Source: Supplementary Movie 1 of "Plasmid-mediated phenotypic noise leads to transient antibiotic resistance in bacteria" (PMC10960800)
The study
The authors combine simulations with single-cell and population experiments on Escherichia coli MG1655 carrying pBGT, a multicopy plasmid (about 19 copies per cell on average) encoding the beta-lactamase blaTEM-1 and GFP, to study plasmid copy number and ampicillin exposure.

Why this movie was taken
MG/pBGT cells grow in a microfluidic chamber (40 × 50 × 0.95 µm) at 30 °C and receive a semi-lethal ampicillin pulse: about 60 min in LB, 8 mg/ml ampicillin for 80 min, then drug-free medium for about 100 min. The top-left label names the medium. Left panel: fluorescence overlay, GFP (green, an indirect readout of plasmid copy number) and red channel (magenta, labelled DsRed); rhodamine in the ampicillin medium stains the medium and marks dead cells. Right panel: segmented cells coloured normal (blue), stressed (yellow) or dead (red); stressed probably means longer than a length threshold, but this is not stated for the movie. Images every 10 min; clock in h:min, 00:00 to 04:10. Scale bar 5 µm.

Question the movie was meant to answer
How do individual cells with different GFP levels behave before, during and after the ampicillin pulse?

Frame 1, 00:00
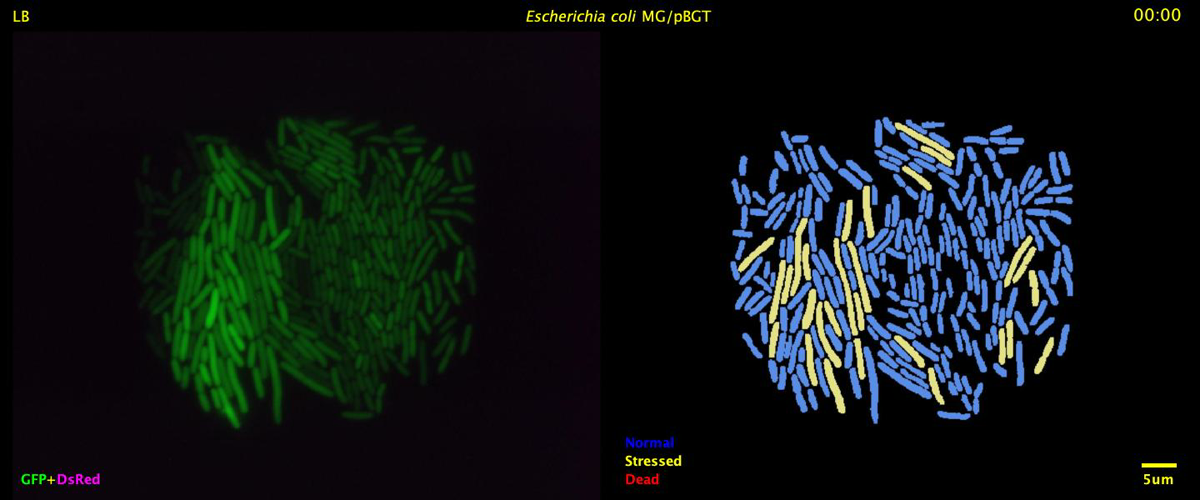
Each E. coli rod here carries many copies of pBGT, so its copy number sets both its dose of blaTEM-1 and, roughly, its GFP level. TEM-1 beta-lactamase works in the periplasm, hydrolysing ampicillin before it can disable the penicillin-binding proteins that cross-link new cell wall. In other work, cells with too little enzyme stop dividing, elongate or bulge, and lyse. pBGT is ColE1-like and lacks machinery to ensure even segregation at division [PMC9720003], so a clonal population can hold a range of resistance levels. In that earlier work GFP was driven by an arabinose-inducible promoter while blaTEM-1 gave the strain an ampicillin MIC of about 8 mg/ml. If the construct is the same, uneven induction could also vary GFP, and the coming dose sits near the population's limit. The pulse will test whether the range of resistance decides who survives, although the enzyme may also protect neighbours by clearing drug around them.

For now the cells are in drug-free LB, packed as a single layer in the shallow chamber, and none is classed dead. GFP is already uneven: a group of aligned, high-GFP cells lies beside many dimmer ones, which suggests related cells inheriting similar copy number, though one frame cannot show descent. Most cells are short rods, classed normal. The "stressed" cells are long and are most common among the high-GFP group, with some elsewhere. Without drug, this label probably reflects length, perhaps from delayed division or plasmid cost, rather than antibiotic damage.

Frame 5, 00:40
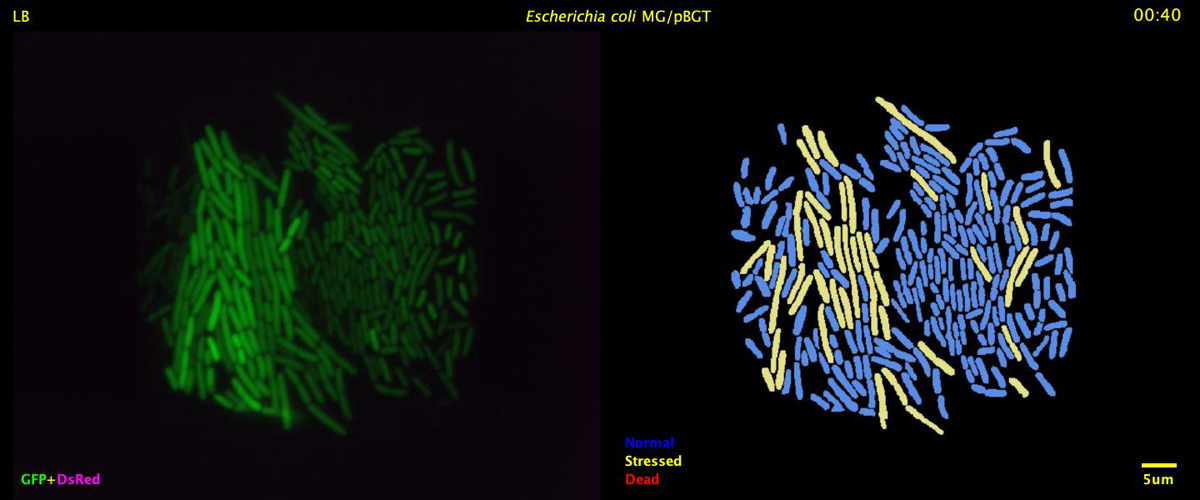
Most cells are still growing and dividing without drug, so this interval sets the baseline for the pulse. Growth pushes the aligned high-GFP cells along their long axes: their group now reaches further toward one channel, while cells pushed out at the other end are lost as fast as they advance. Some cells at the colony's edges have gone, probably squeezed out as the chamber fills. Near one end of the group, several long cells have given way to shorter, "normal" ones, while others elsewhere in it lengthen and become "stressed". This turnover supports the label tracking length through growth and division rather than damage.

Not every cell is growing. Several dim rods along both side walls, including the faintest ones in the strip beside the high-GFP group, hold the same length and place (for example 4.2 to 4.0 µm), while a dim neighbour lengthens from 4.0 to 5.6 µm. They may be dormant or already damaged. None is classed dead, but no dye is present yet to reveal leaky envelopes.

The GFP difference between neighbourhoods persists over roughly one generation at 30 °C, as expected if copy number is partly inherited. High-GFP cells also remain longer than most dim ones. Plasmid burden could slow their division, but lineage-specific size would look similar.

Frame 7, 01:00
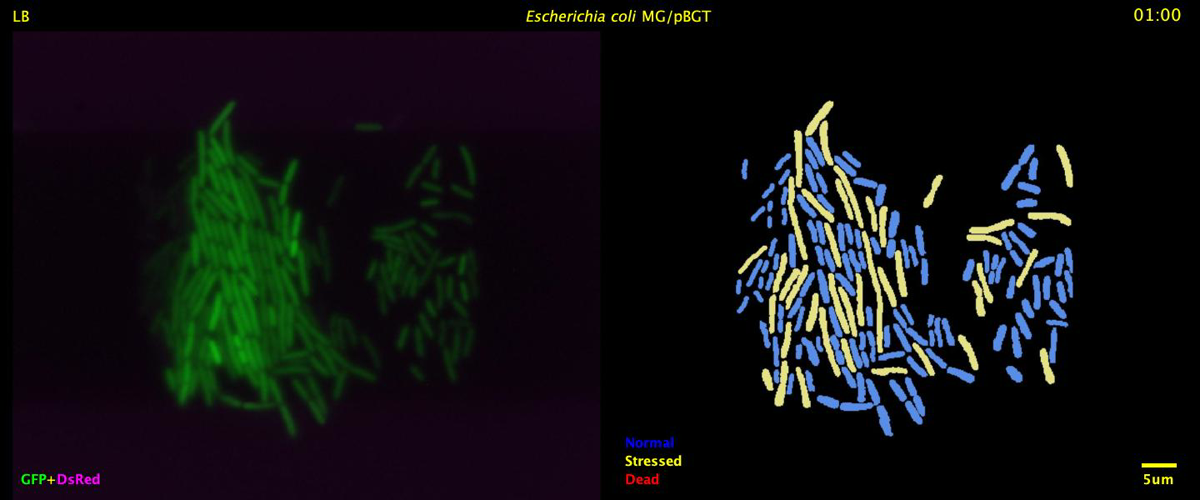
The chamber loses many of its dim cells just as the drug medium begins to arrive, and they probably left by washout rather than by being killed. The label still reads LB, but rhodamine is rising in the flow channels on both sides of the chamber, so ampicillin exposure is probably only beginning. Most of the central dim cells vanish together within the last ten minutes, leaving a gap. None is classed dead, although so little dye is present that leaky cells could not yet be recognised. Beta-lactam lysis usually needs longer, because growth must first weaken the wall; in E. coli given cephalexin, bulging began after about an hour [PMC8372035]. A surge of flow or pressure at the medium switch would explain the loss better, although rapid lysis between frames is possible. This loss should not be read as selection for high copy number.

The tightly packed high-GFP cells largely stay, and several long ones have given way to shorter "normal" cells, so division was continuing. Their slightly lower GFP comes with blur, so it need not mean plasmid loss.

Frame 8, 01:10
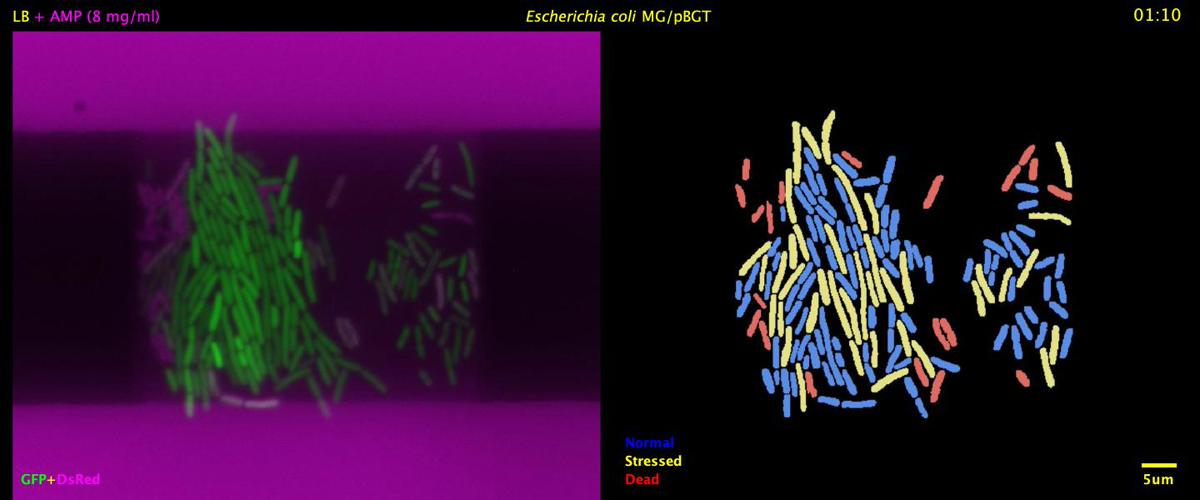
Ampicillin has now reached the cells, and the first detected deaths fall mainly among low-GFP cells, though some of these were probably failing before the drug came. Rhodamine fills the flow channels, and stained cells appear beside the high-GFP group, in the gap and in the dimmer cluster. The cells classed dead had about half the GFP of the others ten minutes earlier, so GFP leaking out at death cannot explain their low signal.

The stained cells have different histories. Several dim rods by the side walls had not lengthened over the previous hour. Beta-lactams act mainly on growing walls, so their immediate staining suggests envelopes already damaged. Others had been growing, including a long dim cell in the loose cluster, which fits too little TEM-1 to protect wall synthesis. Its close neighbour, with similar GFP and similar growth, still excludes the dye, so GFP alone does not settle fate.

Most high-GFP cells exclude the dye: tips reaching into the channel hold no more of it than the medium around them. A bent cell and an end-to-end pair along one channel mouth do take it up although they are not classed dead; the pair's GFP was moderate. Dense packing could also protect through collective hydrolysis. There is no widespread elongation yet, and the shallow chamber's weaker rhodamine signal need not mean less drug.

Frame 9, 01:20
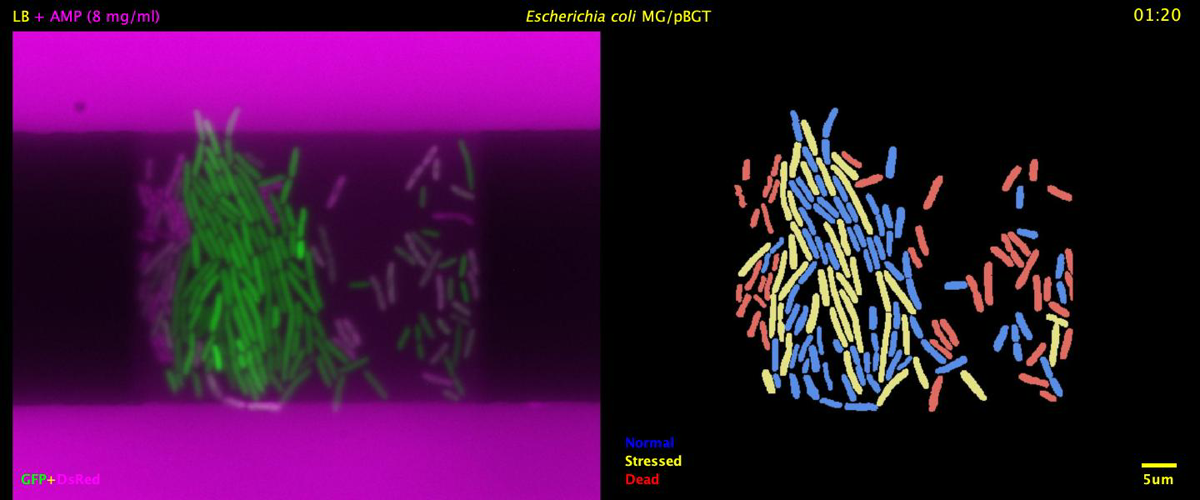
Dye now enters far more of the low-GFP cells, and the number classed dead roughly doubles in ten minutes, from 18 to 40. Stained cells fill much of the looser cluster and the dim fringes of the packed group. The newly stained ones had about half the GFP of the survivors at the previous time point, while greener cells right beside them still exclude dye. Such close neighbours probably meet similar drug levels, so this favours each cell's own TEM-1 supply over shared clearance alone. That reading is strongest for the dim cells that had been growing. Several newly stained rods near the side walls had not lengthened before the pulse, and part of the rise may be dye accumulating in cells that were already leaky.

Both short and long cells in the loose cluster die, so the "stressed" label does not predict death here. Most stained cells remain intact rods, and several keep some GFP, suggesting the envelope has become leaky without bursting.

The high-GFP core stays largely unstained, with no general filamentation. Its channel-facing tips look pale only because they lie in stained medium: they hold no more dye than the channel around them. The bent cell and the pair along the opposite mouth still hold extra dye, so they are probably leaky despite not being classed dead.

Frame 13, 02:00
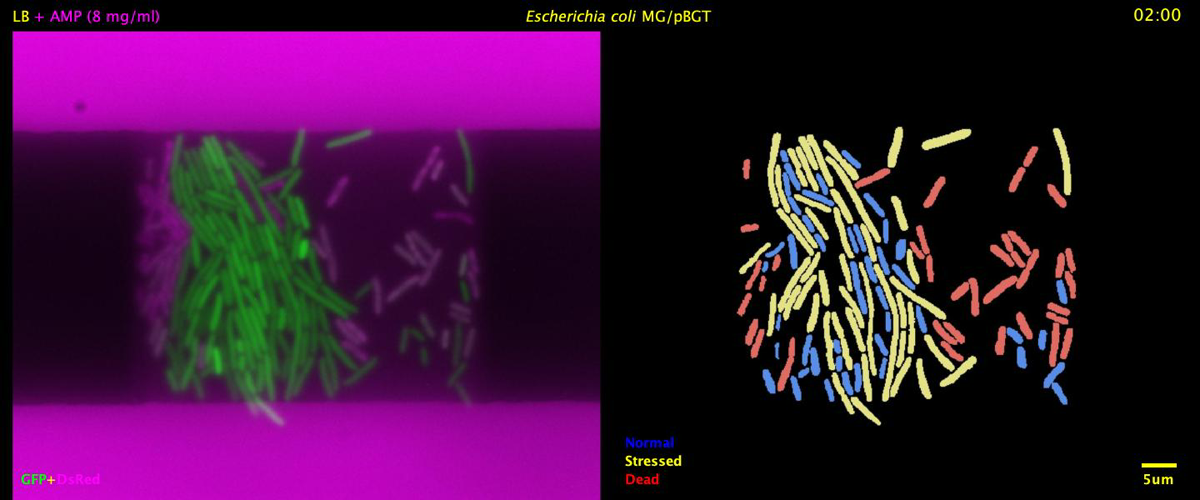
Killing has slowed, and the surviving high-GFP cells now mainly elongate, so ampicillin is affecting them without destroying them. Many short rods in the packed group give way to long ones, most clearly after 01:40, and the group bulges into the gap; median length of cells not classed dead in and around it rises from about 5 to 6 µm. The 01:30 image repeats the 01:20 one, so the onset is known only to within twenty minutes. The cells are still adding wall, but division lags behind growth. TEM-1 probably keeps periplasmic ampicillin below the lethal level, yet enough remains to inhibit septum-building PBP3. Elsewhere, blocking PBP3 with beta-lactams also induced an SOS response that delays division and aids survival [PMC6591824]. The stressed label now fits drug response better than it did before the pulse, though some of these cells were already long and merged outlines may exaggerate the shift.

Most dead cells remain as stained rods without growth, and only a few more join them. Several unstained cells with intermediate GFP stay short in the loose cluster, perhaps arrested; excluding dye does not prove that they are viable.

The last dye-excluding tips at one channel mouth are gone, probably swept away alive by the flow. The dye-filled cells that lay along the opposite mouth have also disappeared.

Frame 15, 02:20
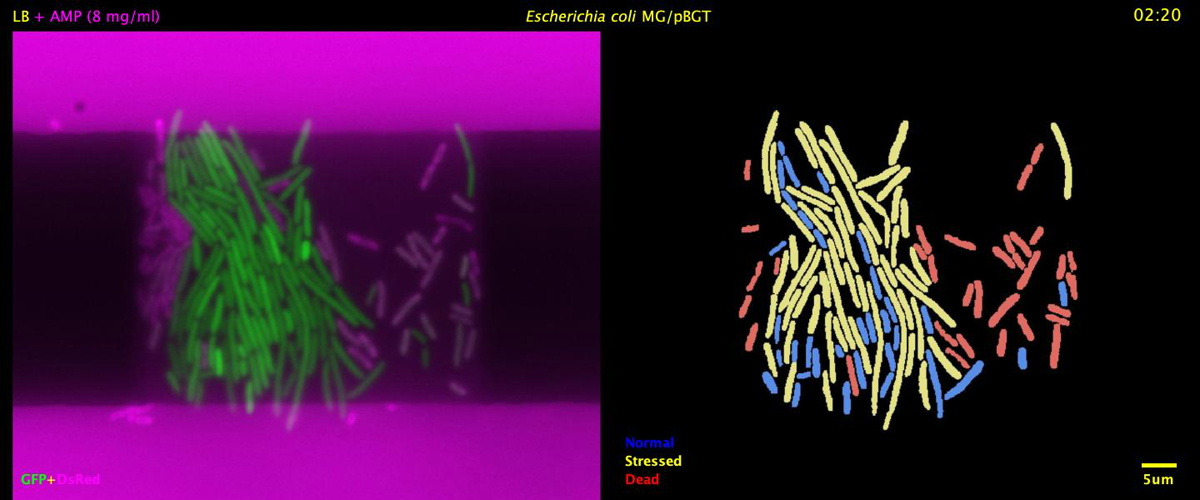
The high-GFP cells are still growing under ampicillin, and elongation without matching division is now their dominant response. More of the packed group is long, and filaments push past both chamber mouths into the drug stream. Their TEM-1 probably still preserves side-wall synthesis while septum building lags. The tips turn pale only where they enter the channel while the rest of each cell stays green, which favours channel glow over dye entry.

One isolated cell across the gap makes a useful test. It had only intermediate GFP when the drug arrived, near the range of cells that died, yet it has lengthened from 7.7 µm at 01:10 to 12.7 µm and still excludes dye. Tight packing and very high GFP are therefore not essential for surviving and growing in the drug, although its GFP has risen since exposure.

Dead cells in the loose cluster stay as stained rods without growth. Few low-GFP, unstained cells remain there; some disappear, and whether they died or washed out is unclear. Stained material gathers at the channel mouths, probably dead cells or debris.

The earlier link between "stressed" and length was too strict: some clearly long cells are now labelled normal. Dead labels also reverse in the packed group, which means misclassification, not revival.

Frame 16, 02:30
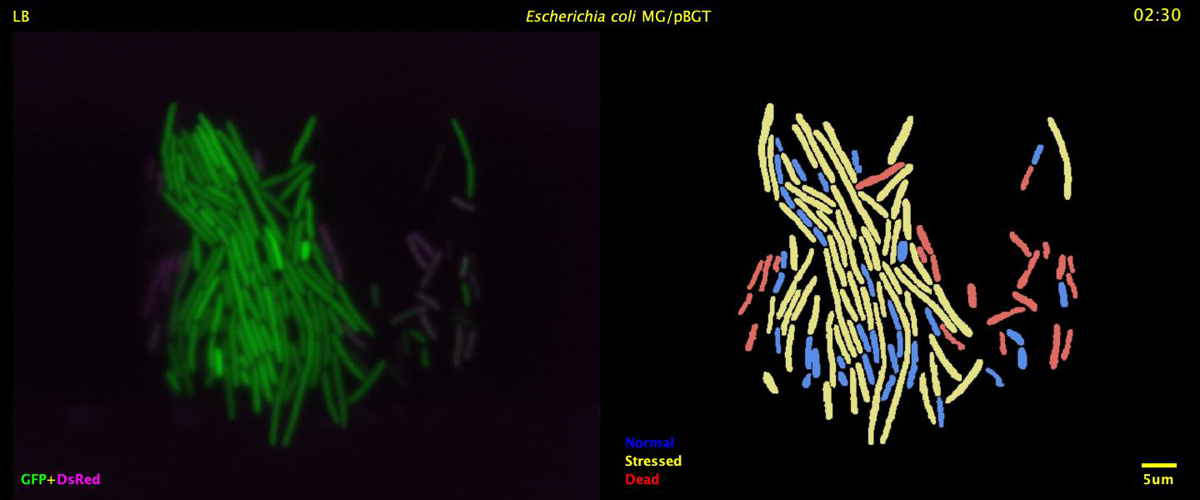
Drug-free LB has now replaced the ampicillin medium, but the high-GFP cells have not yet returned to normal size. Most remain long, and filaments at one end reach further into the channel, so growth continues without a clear burst of division. TEM-1 can destroy ampicillin left in the periplasm, but beta-lactams bind PBPs covalently, so septum building probably waits for new PBP3, or for any SOS block on division to lift.

With rhodamine gone from the channels, the pale filament tips are green along their full length. Their envelopes were therefore probably intact, and the paleness was glow from the surrounding medium.

The dead cells fade too, consistent with dye leaking back out through damaged envelopes. Much of the stained mass flanking the packed group disappears, through dye loss, washout or both. Fading is not revival: a dim, previously stained cell now labelled normal, and a green, unstained one labelled dead, show that these labels are unreliable during washout.

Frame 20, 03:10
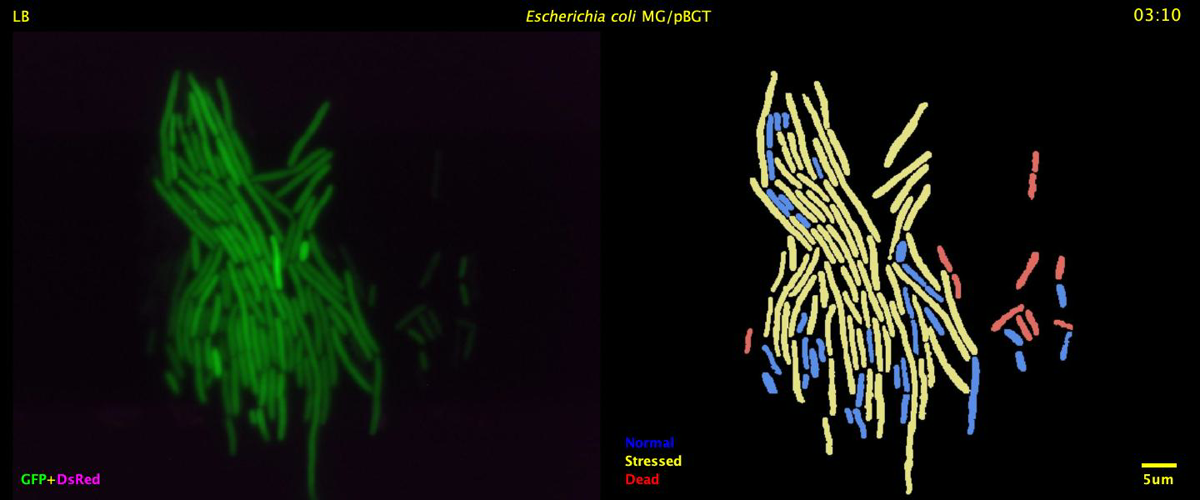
Forty minutes after the switch, the high-GFP cells are still growing, but division has not clearly caught up. The packed group lengthens at both ends and one filament reaches far into the channel, so wall synthesis continues; median length of cells not classed dead rises from about 6.2 to 6.9 µm while their number hardly changes. A few shorter cells appear within the group, perhaps from the first divisions, but segmentation may have split filaments. Residual PBP inhibition or an SOS block could explain the lag. GFP per cell stays nearly constant, apart from a brief dip at 02:50, so the cells make new GFP about as fast as growth dilutes it, and there is no sign of plasmid loss.

The long green cell labelled dead grew from 8.5 to 11.4 µm between 02:30 and 03:00 and is still there now, so it is alive. By contrast, the loose-cluster cells stay the same size, including short ones labelled normal; those are probably arrested or dead. Two very bright, stubby cells, one beside the packed group and one within it, also fail to grow. Both had almost stopped lengthening before ampicillin arrived, so high GFP does not guarantee growth and their arrest need not be drug damage. The dead cells' dye is nearly gone. The GFP-positive filament across the gap vanished after 02:40, probably washed out.

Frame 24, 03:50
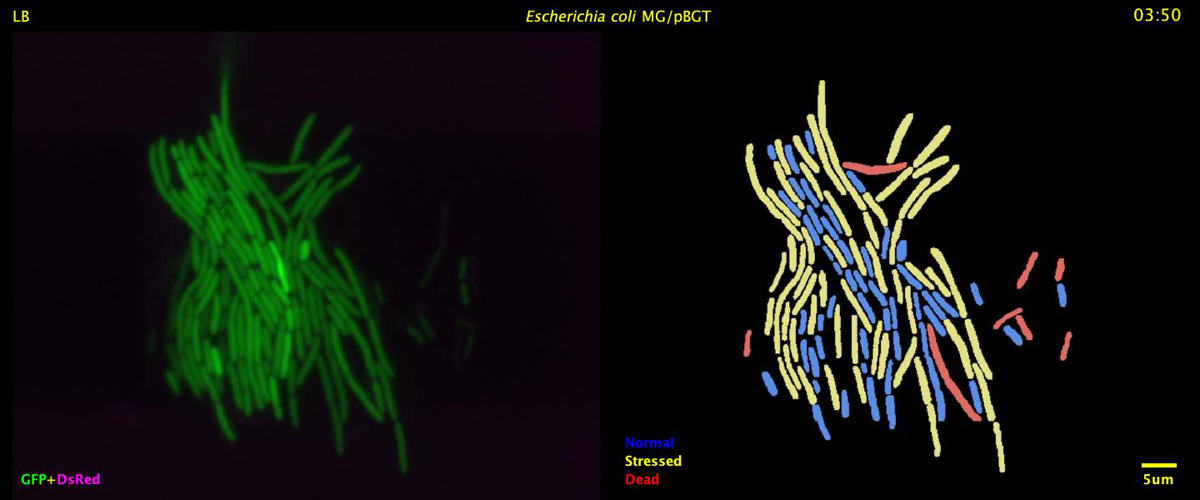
Division is now catching up with growth, so the high-GFP survivors are recovering from the division block. Long cells through the middle of the packed group give way to end-to-end rows of short "normal" cells, most clearly from 03:30, about an hour after the drug left. Median cell length peaks near 7.4 µm at 03:20 and falls to 5.9 µm now, while the number of outlined cells not classed dead in and around the group rises from about 82 to 95. Dark gaps in the GFP signal match many of the new boundaries, which favours real septation over segmentation splitting filaments. Fresh PBP3, or the end of an SOS block, probably lets division sites with already separated chromosomes complete their septa. The timing varies between cells: many at the group's edges remain long.

The colony hardly expands because filaments reaching into the channels are lost as others grow, probably sheared away or washed out. GFP is slightly higher than at 03:10 as the image sharpens, so division brings no visible loss of plasmid signal.

The loose-cluster cells still do not grow, and neither do the two bright, stubby cells. Two long, green cells labelled dead are probably misclassified.

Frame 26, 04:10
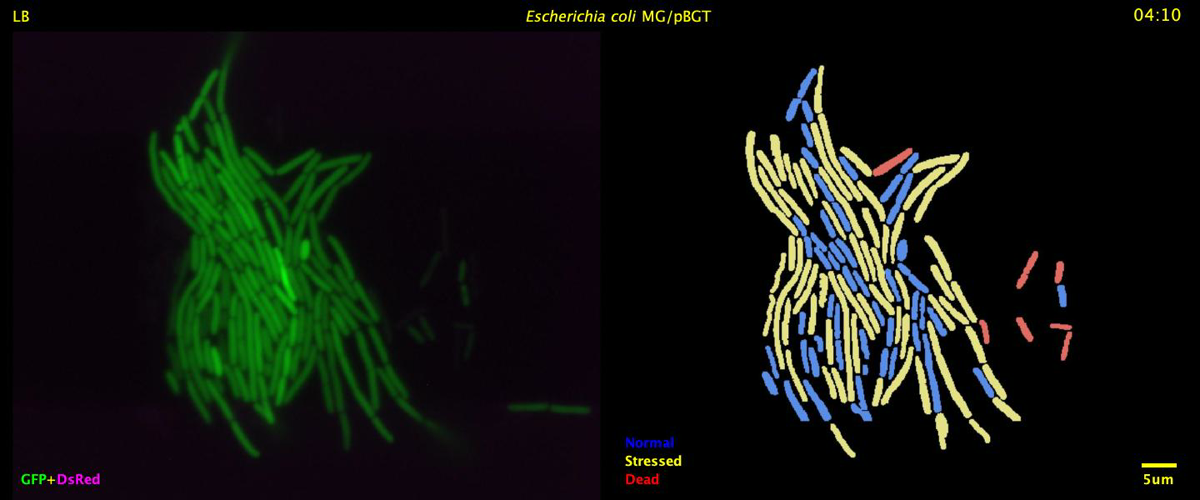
The high-GFP survivors are rebuilding the population, although their return to normal size is still uneven. New end-to-end pairs and short cells appear at the group's edges, and a chain of shorter cells now extends into one channel where mainly filaments reached before. Many short daughters in the middle lengthen again, some back into the "stressed" class, which probably reflects regrowth between divisions rather than renewed drug damage.

A long, green "dead" cell beside the gap has divided in two, with a dark gap in its GFP, while the other is no longer labelled dead, confirming that dead labels can be wrong. The two bright, stubby cells and the faint loose-cluster rods still show no growth. A GFP-positive pair newly seen in the other channel was probably carried there, but its origin is unclear.

Overall, higher GFP accompanied survival, elongation and later division, consistent with more TEM-1 from more plasmid copies. Shared ancestry and packing remain confounding factors, and so does growth before the drug: several dim cells that stained had not been growing, and the two brightest non-growers had nearly stopped before the pulse.

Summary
PBGT copy number varies between *E. coli* cells and sets their dose of TEM-1, which hydrolyses ampicillin in the periplasm, and roughly their GFP. Before the drug, GFP differed between neighbourhoods and the differences persisted through growth (00:00–00:40), consistent with inherited copy number. Several dim cells near the side walls were not growing. Many dim cells left the chamber at 01:00, probably by washout. From 01:10 to 01:20, rhodamine entered mainly low-GFP cells (18 classed dead, then 40), probably because too little TEM-1 left wall synthesis exposed, though some were probably failing already. Killing then slowed. By 02:00–02:20, most high-GFP cells excluded dye and elongated, so growth continued while division lagged, probably because residual drug inhibited septum-building PBP3 or an SOS response blocked division. Drug-free LB returned by 02:30, yet the survivors kept lengthening until about 03:20, with steady GFP. Rows of short cells appeared from about 03:30 and were clear by 03:50. At 04:10 short and long cells coexisted, so recovery was under way but incomplete. The loose-cluster remnants did not regrow.

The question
The movie answers this partly. Before the pulse, low- and high-GFP cells both grew, though high-GFP cells tended to be longer and several dim ones were static. During it, low-GFP cells stained first and most (01:10–01:20; about half the GFP of survivors just beforehand), whereas high-GFP cells mostly elongated (02:00–02:20). Afterwards, high-GFP cells kept growing (03:10), then divided unevenly (03:50–04:10). Growing dim cells that died beside greener survivors argue for a cell's own TEM-1 dose, and an isolated intermediate-GFP cell that grew from 7.7 to 12.7 µm in the drug shows that packing is not required. In the companion MG:GT movie, at 2 mg/ml for a shorter pulse, nearly all cells filamented together, without mass staining, and most were short again by 03:10. That contrast suggests that the mixed fates here come with the multicopy plasmid, although dose and duration differ. Limits remain: this is one chamber, GFP is confounded with ancestry, packing and earlier growth, many dim cells were lost at 01:00, the 01:30 image repeats 01:20, and some labels are wrong. GFP reports copy number only indirectly; in earlier work with pBGT it was under an arabinose-inducible promoter [PMC9720003].

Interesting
1. Division resumed clearly only about an hour after drug removal, although growth continued. MG:GT cells took a similar time, 60–80 minutes, so the lag does not require a multicopy plasmid. Cells may need new PBP3 or relief from SOS, which PBP3 inhibition can induce [PMC6591824]. The lag is fairly certain, its cause is not. Imaging labelled FtsZ and PBP3 with an SOS reporter, in wild-type and *sulA* mutants, would separate these.

2. Two of the brightest cells hardly lengthened from before the pulse to the end. One separated from a bright sister by 00:40: the sister grew and its GFP fell, while the stubby cell's GFP rose. Arrest therefore preceded the drug, and lack of dilution could raise GFP, so high GFP may sometimes be a consequence of arrest. I am confident about the lack of growth, but unsure of its cause. Single-cell plasmid counting and a membrane-potential dye, with longer recovery, would test it.

3. Several of the cells that stained first had not grown for up to an hour before the drug. Some apparent ampicillin deaths may therefore be older damage revealed when the dye arrived. I am fairly confident that these cells were static, but not that they were dead. Adding rhodamine alone before the pulse would identify them. Two neighbours with similar GFP that both grew beforehand still had opposite fates, so GFP and growth together do not fully predict survival.

